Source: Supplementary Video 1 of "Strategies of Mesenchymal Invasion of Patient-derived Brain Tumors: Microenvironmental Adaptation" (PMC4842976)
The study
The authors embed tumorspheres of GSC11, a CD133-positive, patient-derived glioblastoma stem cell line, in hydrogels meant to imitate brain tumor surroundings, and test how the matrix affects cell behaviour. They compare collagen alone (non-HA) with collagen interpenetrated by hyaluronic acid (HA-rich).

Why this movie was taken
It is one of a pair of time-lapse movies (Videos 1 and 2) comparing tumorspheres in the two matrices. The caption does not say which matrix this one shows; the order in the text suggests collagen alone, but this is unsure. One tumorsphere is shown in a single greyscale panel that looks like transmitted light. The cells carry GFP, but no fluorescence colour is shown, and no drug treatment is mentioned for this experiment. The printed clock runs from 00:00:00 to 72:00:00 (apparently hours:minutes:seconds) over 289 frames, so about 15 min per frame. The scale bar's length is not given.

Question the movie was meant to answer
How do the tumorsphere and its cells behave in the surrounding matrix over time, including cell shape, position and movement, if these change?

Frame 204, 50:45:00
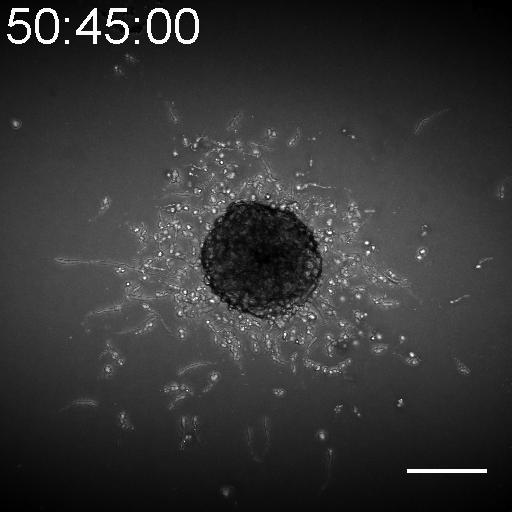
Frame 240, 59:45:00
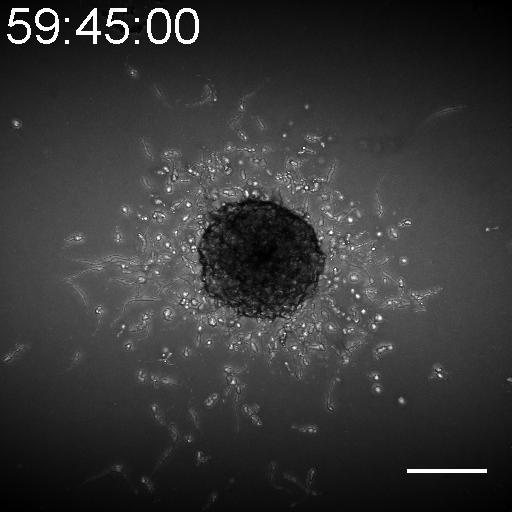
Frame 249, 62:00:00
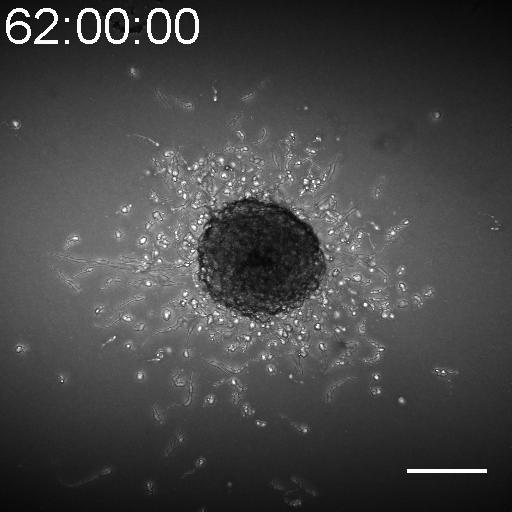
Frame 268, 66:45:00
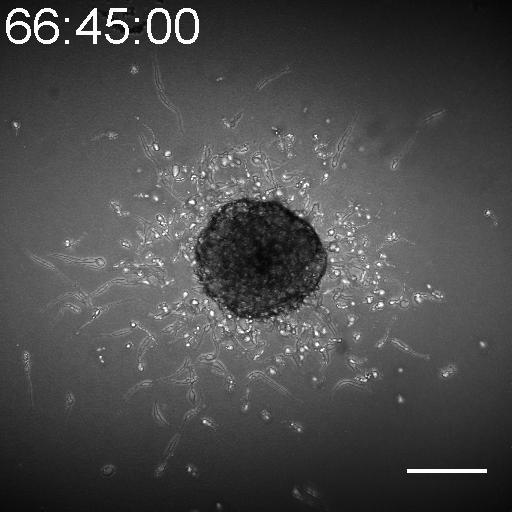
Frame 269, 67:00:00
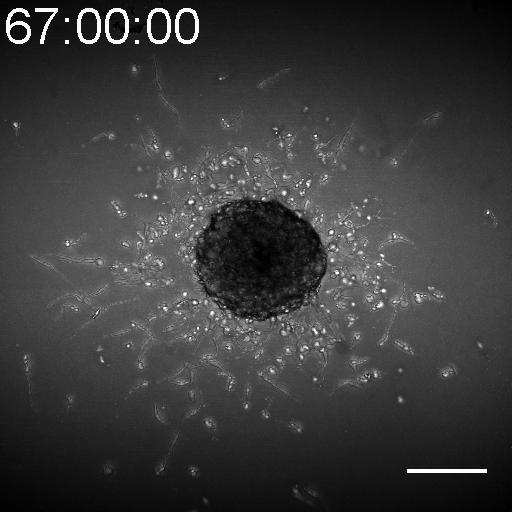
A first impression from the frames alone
A fast invader rounds up and stays parked for most of a day. Seen: an elongated cell covers a long distance outward between 43:00 and about 49:15. A compact bright body then occupies almost the same place in every sheet from 50:45 to 67:45, about 17 hours, with no visible split. It may shift slightly or lengthen by 69:45 to 72:00. The notes used a distant round body as a drift reference without asking why it stopped. Known: mitotic rounding normally ends much sooner. Inference: this is a third outcome of rounding, alongside probable division and a four-hour pause. It could be a quiescent or slowly cycling stem-like state, mitotic arrest, loss of grip, or death. A late re-elongation would argue against death.

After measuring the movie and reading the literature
Brain-tumour cell parks for hours, then crawls again
One brain-tumour cell that had crawled quickly away from its cluster pulled in its tail, sat as a motionless ball for about 17 hours without visibly dividing or dying, then stretched out again and crawled off.

Two limits come first. The cause cannot be tested, because the films carry no cell-cycle, adhesion or viability signal. And the complete sequence is rare among the cells I could check: 2 of 5 selected cells in this movie and no clear case in Video 2.

The focal cell itself is clear. It leaves the tumorsphere as a slender crawling cell, travels 124 pixels between 41:00 and 49:45, bends, and pulls everything into one round body. Nothing was waiting at that spot. For 10.75 hours it has no processes and its centre moves by 0.1 pixel. For about six more hours it puts out short-lived feelers while the body stays put. From 67:15 it stretches again, as elongated as before (aspect ratio 2.87 against 2.88), and crawls inward at 3.9 pixels per hour instead of 14. Drift, repeated frames and a swap of cells do not explain this.

A corpse does not do this. Normal mitotic rounding usually ends within an hour or two (established knowledge), and no second cell appears. A single-frame lobe at 58:30 is the one hint of division, but neither area nor signal halves across it. Signal does fall later; three other motionless bodies fall in step as the background brightens, so this is illumination. The cell's smaller outline after leaving still allows a hidden sister, as does imaging in one plane. Quiescence also stays open. The simplest account is a very long pause in stop-and-go migration, with loss and recovery of polarity as an inference.

Other cells park too. One in the main movie stays compact for about eight hours, then elongates and leaves, but outward, so turning back is not a rule. Another arrives elongated and is still parked at the end, after almost 20 hours. In Video 2 one cell parks for 12 hours to the end. I first took an elongated shape beside it for its restart; enlarged, it is a second cell arriving. Automatic counts of stationary spots, 34 and 48, contain debris and turnover and give only a ceiling.

The source paper uses these videos to show stronger invasion with hyaluronic acid; its single-cell sequence covers six hours of movement. The nearest paper opened shows glioma stem cells stopping to divide, with daughters leaving in reverse directions; breast cancer cells switch between slow rounded and faster elongated forms. What is left as new is small: one well-documented 17-hour stop without visible division. Its use is as a warning that a round, still invader need not be dead or dividing.

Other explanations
1. Quiescent or slow-cycling state causing the stop: about 10%. For: long inactivity and recovery. Against: nothing specific; cannot be tested, no marker.
2. Mitotic arrest with slippage or failed division: about 7%. For: round, bright, one-frame lobe at 235 and brighter core after. Against: processes return gradually over 6 h, no second body.
3. Division with a sister hidden out of plane: about 5%. For: single plane, lobe, smaller mask after exit (212 against 348). Against: no halving across 235, and the later signal fall is shared by three other still bodies.
4. Death or debris: about 1%; refuted by renewed processes and movement.
5. Drift, focus or replacement by another cell: about 2%; frame-by-frame continuity and stable sphere. This rival did turn out true for one supposed repeat in Video 2.
A gel obstacle could trigger the stop in the main explanation; x = 15 px is the image edge, not shown to be the gel edge.

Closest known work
Nearest: PMC6503361 (passages opened): glioma stem cells in brain slices, every 20 min for 144 h, stop temporarily at division and daughters leave in reverse directions; to-and-fro movement. Same: a glioma stem cell stops, then moves with a changed direction. New here: one 17 h stop, 10.75 h of it process-free, with no visible division.
PMC8516896 (passages opened): breast cancer cells in collagen switch spontaneously between rounded and elongated shapes and move less when rounded; dwell times called short. Differs: other cell type, no single long parked event in the passages read.
PMC3228695 (passages opened): SOX2-depleted glioma cells round by blebbing, then stretch and move. Differs: induced and blebbing.
PMC6375955 (passages opened): motile and static glioma cells in vivo; no pause duration in passages read.
PMC7044427 and PMC6818150, passages opened: nothing on long rounded pauses found with the words searched.

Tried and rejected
Death, debris or a pre-existing body. Drift and repeated frames. Visible split at 235. Signal fall after 244 as halving: shared by three control bodies. Video 2 (387,148) as a departing repeat: withdrawn, another cell arrives. (306,105) as a repeat: withdrawn, always compact. Direction reversal as a rule: withdrawn, 1 of 2. First tracker discarded. Stationary-spot count kept only as an upper bound. Not run: cell-cycle or viability test (no reporter), an unbiased pause-length distribution, and a matrix comparison (matrix not labelled).

